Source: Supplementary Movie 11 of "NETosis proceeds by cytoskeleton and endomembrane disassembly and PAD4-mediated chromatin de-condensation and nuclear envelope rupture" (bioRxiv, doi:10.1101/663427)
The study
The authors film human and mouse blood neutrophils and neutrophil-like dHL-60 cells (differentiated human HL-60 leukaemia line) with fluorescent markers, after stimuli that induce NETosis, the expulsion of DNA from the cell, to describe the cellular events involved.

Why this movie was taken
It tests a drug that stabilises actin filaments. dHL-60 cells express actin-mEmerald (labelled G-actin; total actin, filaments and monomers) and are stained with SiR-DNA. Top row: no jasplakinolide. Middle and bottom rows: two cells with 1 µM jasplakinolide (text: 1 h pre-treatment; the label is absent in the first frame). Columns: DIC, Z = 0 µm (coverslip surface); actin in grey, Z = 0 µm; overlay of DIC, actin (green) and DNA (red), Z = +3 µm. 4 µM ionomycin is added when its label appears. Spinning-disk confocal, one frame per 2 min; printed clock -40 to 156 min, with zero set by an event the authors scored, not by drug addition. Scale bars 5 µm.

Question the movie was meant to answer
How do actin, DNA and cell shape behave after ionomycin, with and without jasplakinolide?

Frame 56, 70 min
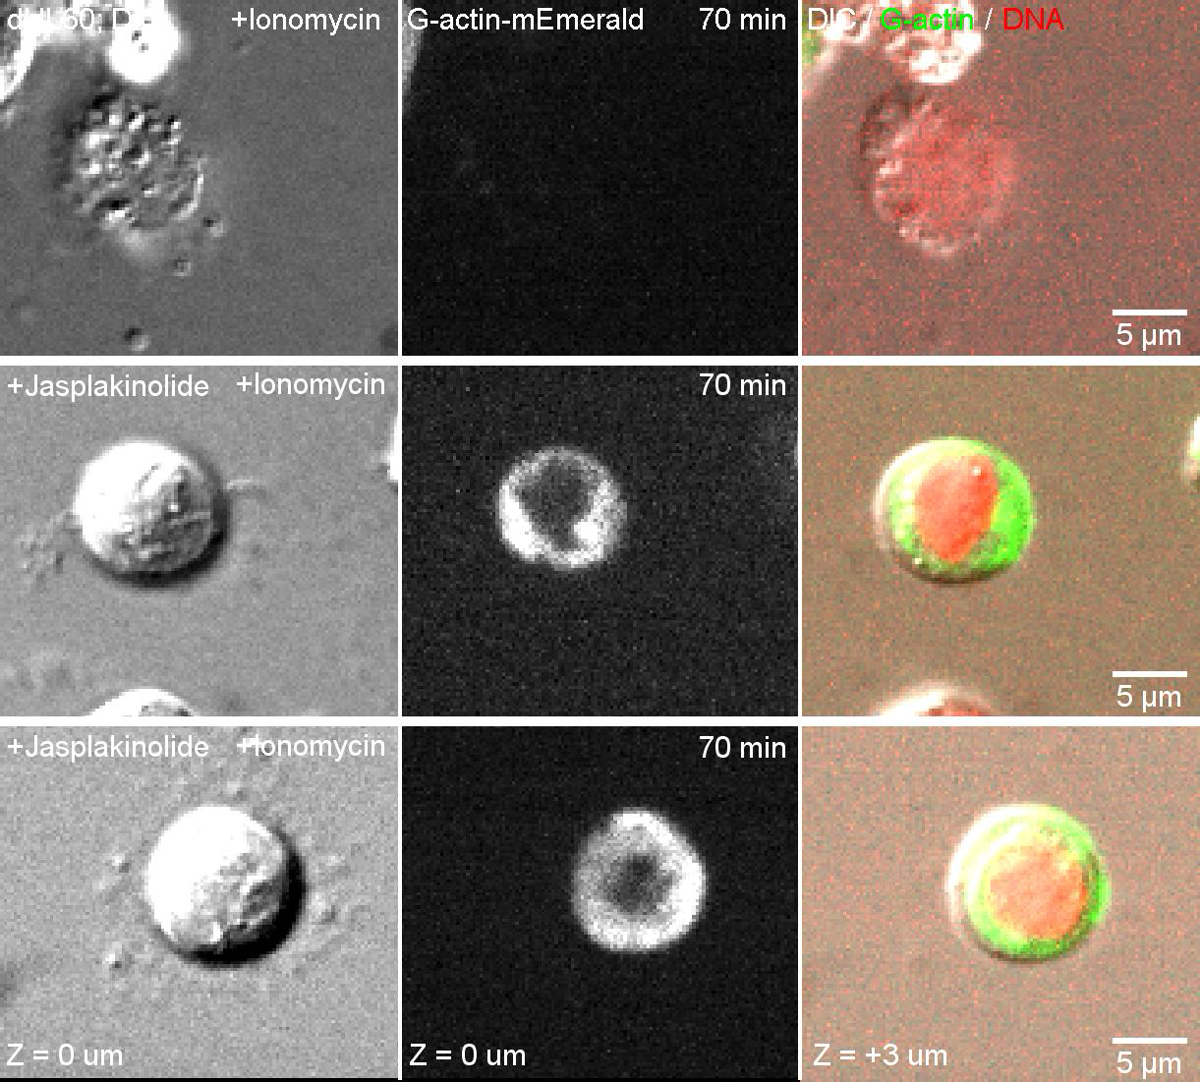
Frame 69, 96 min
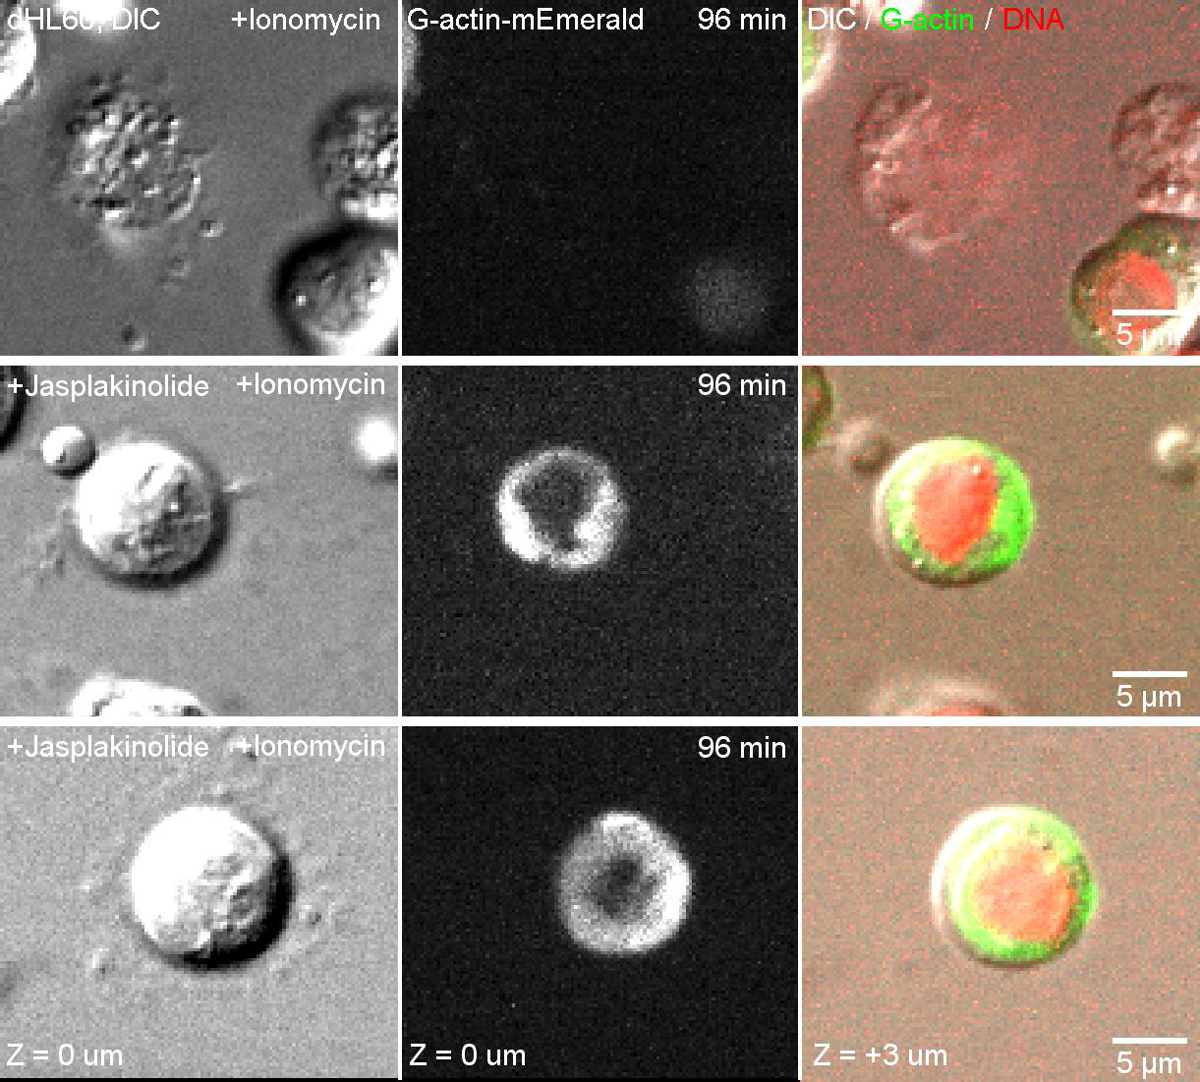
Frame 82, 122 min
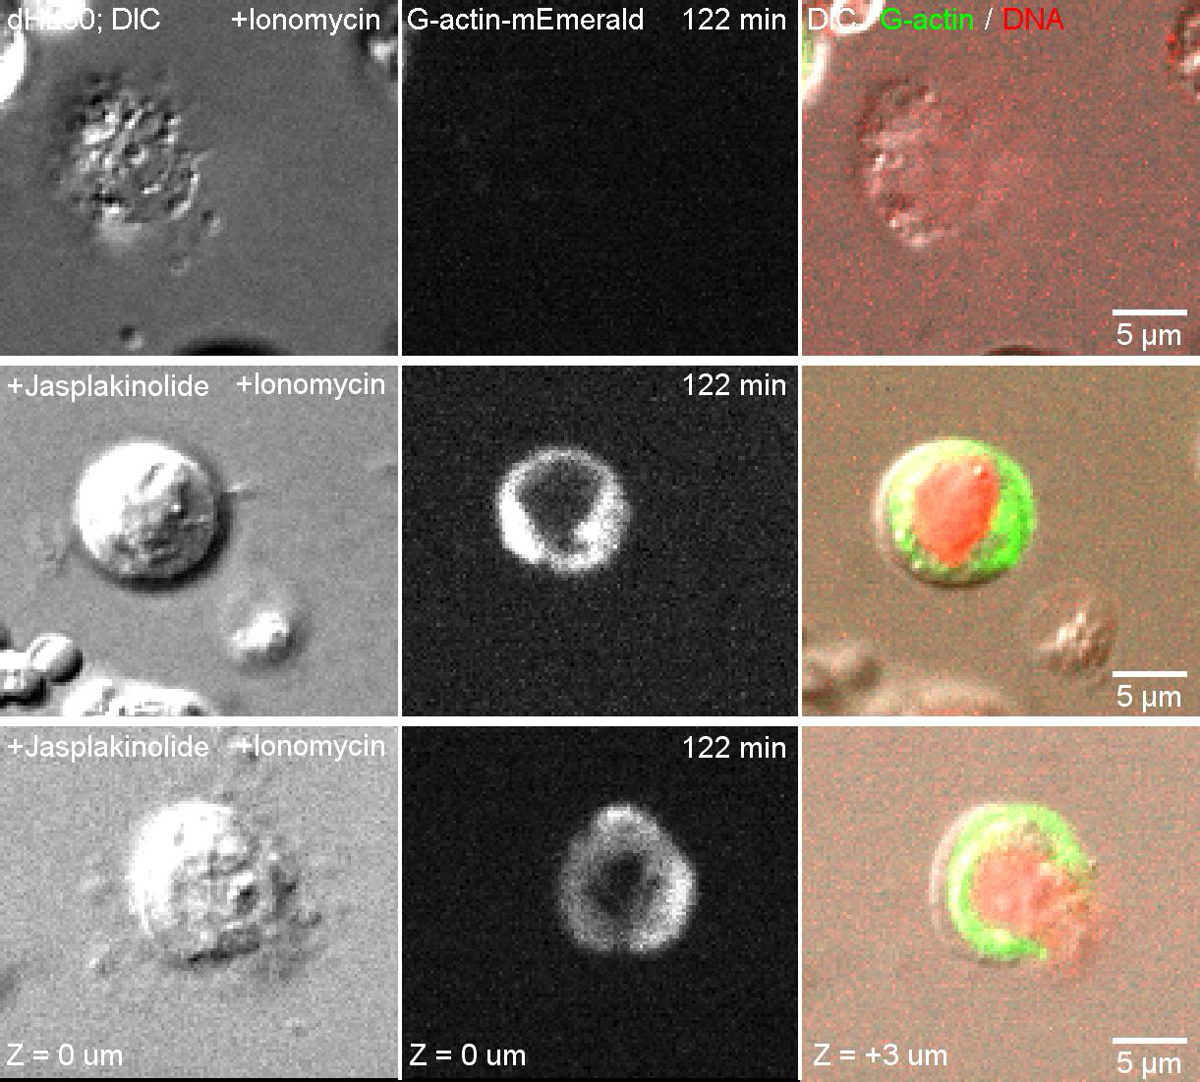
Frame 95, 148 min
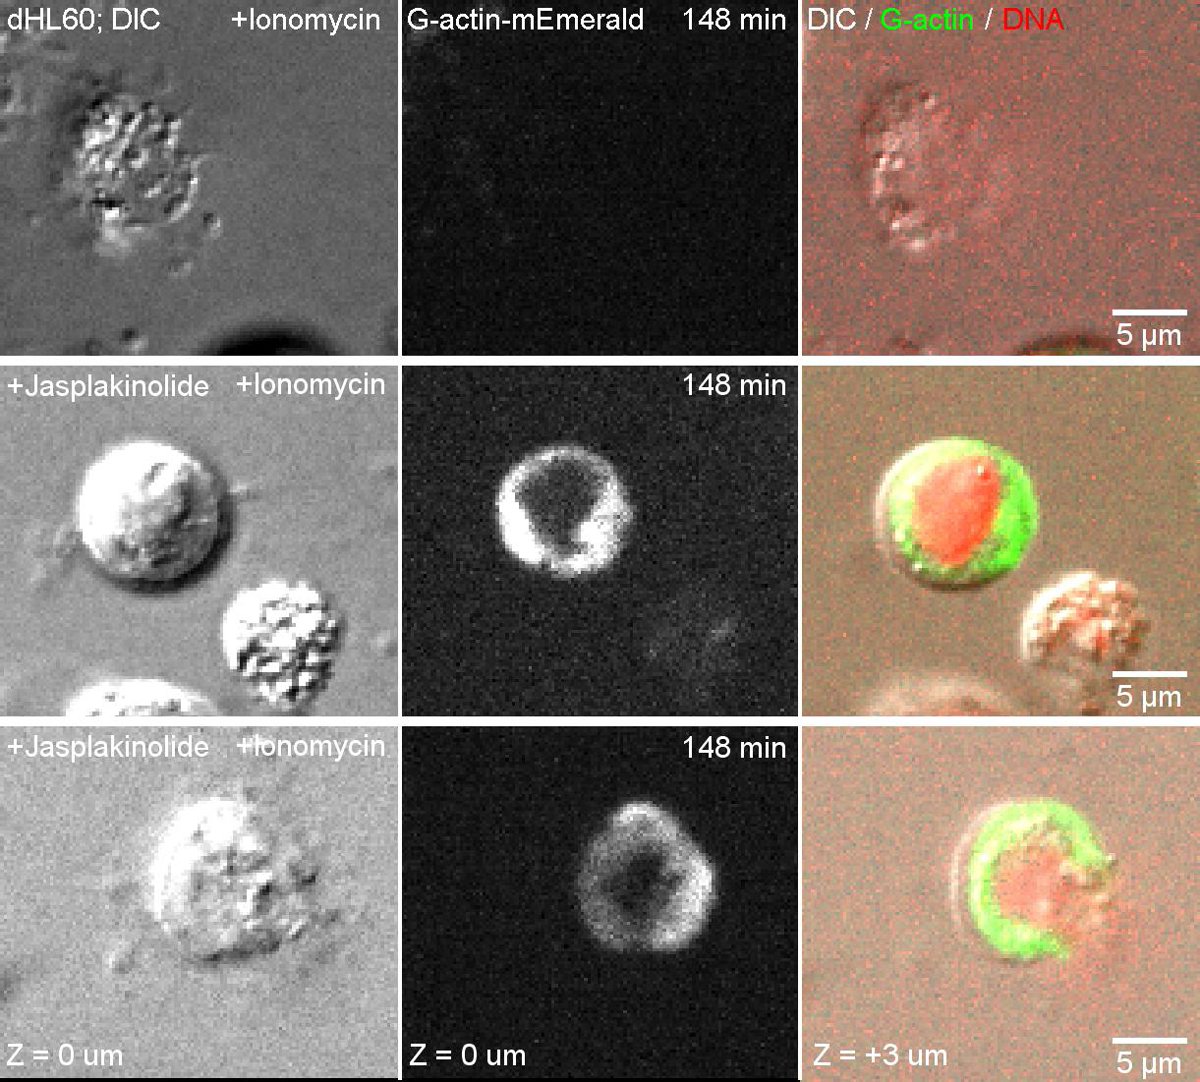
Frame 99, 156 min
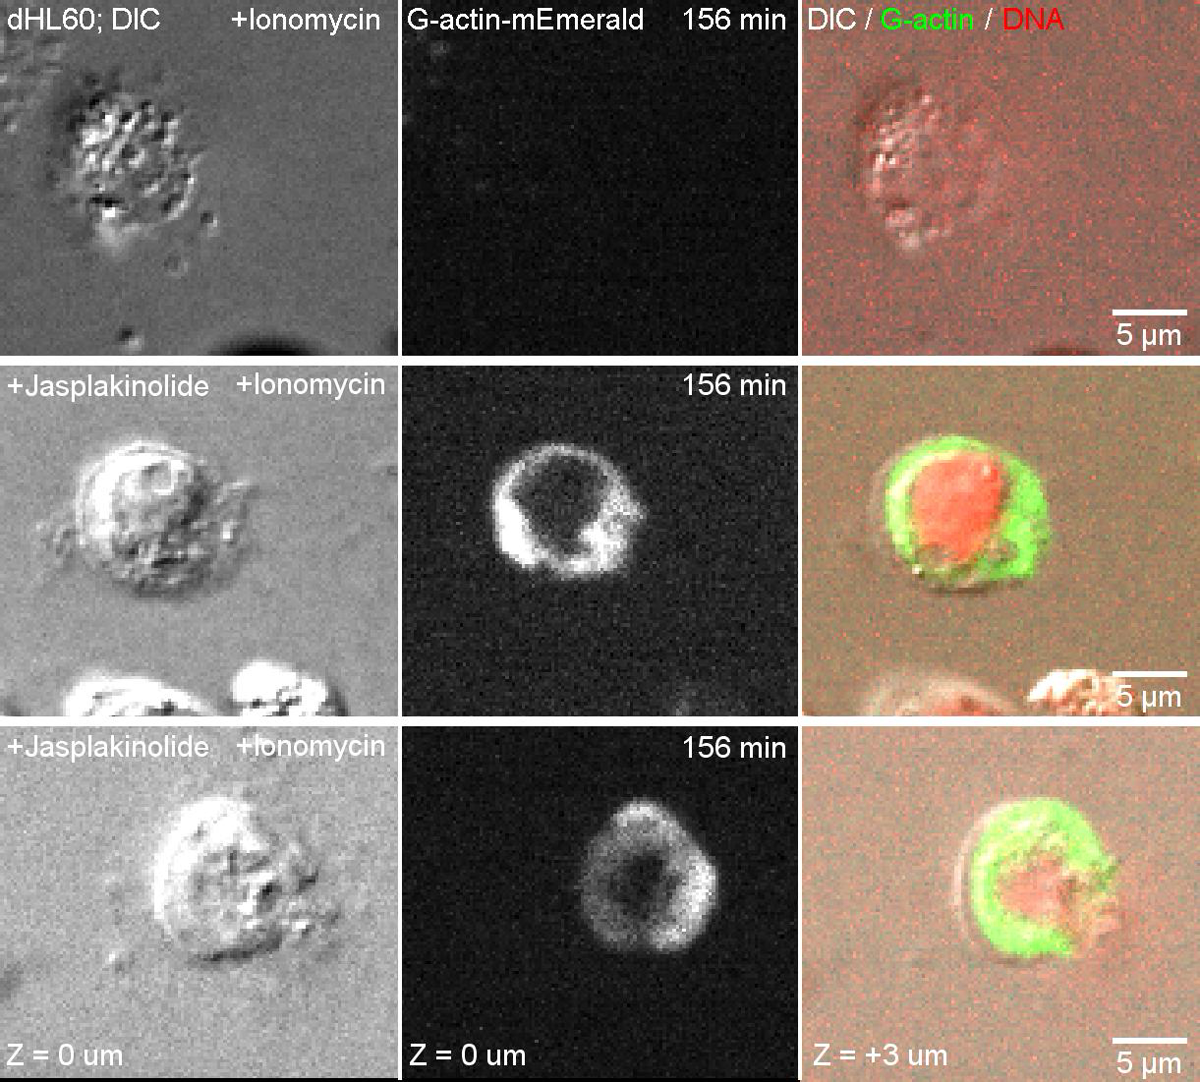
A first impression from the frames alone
Cell lysis without DNA escape: the nucleus enlarges and becomes rounder but stays sharply bounded. By 152 min the smooth DIC relief has collapsed and granular material lies outside. The DNA region grows (notes: about 32 to 40 µm²) yet keeps a sharp edge and an actin-poor interior to 156 min. The untreated cell's DNA region loses its sharp boundary at or just after lysis. Plasma membrane opening and DNA release therefore look separable here, perhaps because the nuclear envelope outlives the membrane. The movie stops four minutes later, so a short delay is not excluded.

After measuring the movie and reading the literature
Leaky cell's nucleus swells but keeps its DNA
In one of two filmed cells given an actin-stabilising drug, the cell suddenly lost its normal optical contrast and its nucleus looked larger while its DNA stayed in one compact mass for the last four minutes of filming; the source paper already reports that leakage and DNA release are separate steps.

What cannot be shown comes first. The movie has no impermeant dye, no nuclear-envelope marker and only one DNA plane, so neither membrane opening nor a surviving envelope is demonstrated. What is seen is one event in one of two jasplakinolide-treated cells, over three frames.

Between 150 and 152 min that cell's smooth DIC relief collapses; saturated pixels fall from 0.317 to 0.144 of the cell disc. Its DNA region becomes rounder and larger, from about 32 to 41 µm², but about a third of this comes from a clipped red channel. The actin-free hole in another plane also widens, as does the whole outline, so flattening may contribute. The DNA stays compact: the edge softens from about 0.6 to 0.8 µm, with no halo.

The contrast with the untreated cell is weak. In its first three frames after lysis, that cell's DNA area grows similarly and its edge reaches 0.79-0.97 µm, slightly more than in the treated cell; obvious dispersal takes ten minutes or more. The other treated cell loses its edge at once as DNA leaves through a gap.

Other movies are mixed. In Movie 3, without drug, the nucleus stays bounded for about 12 min after DIC contrast is lost, then ruptures; it does not enlarge when contrast is lost. In Movie 12, both cells collapse and spread their DNA within the same two-minute frame. Across six timed events, two stay compact, one is intermediate and three disperse at once. Separation of the two steps is therefore possible but not general, and no drug dependence can be claimed.

Two clues for an intact envelope fail. The second treated cell stays actin-poor inside after its DNA has left, and Movie 3 DNA keeps a sharp edge after nuclear rupture.

The best reading, about 65%, is early permeabilisation or lysis before DNA has spread, cut off by the end of the film, with a possible contribution from the actin shell. The source paper already says permeabilisation may precede or follow nuclear rupture but always precedes extracellular DNA. Figure 3H reports that jasplakinolide leaves permeabilisation unchanged and lowers NET release. The movie legend presents this very cell as blocked by cortical actin.

The observation stands, the general conclusion is already published, and only a modest late enlargement in a single cell is undescribed. An envelope marker, an impermeant dye, full stacks and longer filming would decide whether that nucleus stays closed.

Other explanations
These overlap, so the figures do not sum to 1.
1. Envelope outlives the plasma membrane specifically because of jasplakinolide, about 10%. For: actin never equalised into this DNA region, whereas in the untreated cell it did before lysis (nucleus 70 to 114, ring 155 to 110, frames 30-41); treated edge blurs slightly less. Against: stabilised actin cannot diffuse freely, the second treated cell released DNA, and a drug-free cell shows the same order (Movie 3).
2. Envelope outlives the membrane, drug or not, about 45%. For: Movie 3; paper's PAD4-knockout cells permeabilise with generally intact envelopes. Against: no marker here.
3. Envelope leaky or open but chromatin stays together or is caged by the actin shell, about 35%. For: authors' legend says cortical actin blocks release; sharp edges occur without an envelope. Against: no DNA lobe seen outside the nuclear region.
4. Non-NETotic necrosis with passive swelling of an unrounded nucleus, about 25%. For: DNA stayed angular (eccentricity about 0.68) until lysis. Against: no death-mode marker.
5. Flattening, focus and clipping explain most of the enlargement, about 30%. For: outline grew about 15%; clipping explains about a third. Against: both planes and three frames agree.
6. DNA already outside at another height, about 10%; cannot be tested in one plane.

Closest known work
- Nearest: the source preprint 10.1101/663427 (opened). Same: permeabilisation separable from nuclear rupture and DNA expulsion, unchanged by jasplakinolide; this cell shown as blocked release. Left as new: only its DIC collapse and modest DNA-area growth in the last 4 min, in 1 cell. Journal version PMC7132277 could not be opened.
- PMC6138659 Neubert 2018 (passages opened). Same: chromatin swelling as driver; early jasplakinolide blocks NETs. Differs: mainly PMA-stimulated human neutrophils, 10 µM drug; lamin layer tears before plasma-membrane rupture.
- PMC7502743 (opened): authors' reply on actin disassembly; nothing on this event.
- PMC11384698 and PMC10657445: search abstracts only, not opened.

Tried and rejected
- First scale-bar detection was wrong; corrected to 73-74 px per 5 µm, a check areas discarded.
- Edge width in a check failed (NaN) for middle-row frames before the event; redone in a check.
- Panel-wide DNA sum: unusable because of passing debris and clipping.
- Mean DIC brightness did not detect the collapse; saturated fraction did.
- Actin exclusion as an envelope test: rejected (stays actin-poor after DNA escape in the other treated cell).
- Sharp DNA edge as an envelope test: rejected (Movie 3 after nuclear rupture).
- Treated-versus-untreated contrast as a drug effect: rejected, one cell each and 4 min against more than 110 min of follow-up.
- Movie 17 knockout cell: no DIC collapse in frames viewed.
- My first report sampled Movie 12 at 8-min steps; rechecked frame by frame, which counted against the reading.

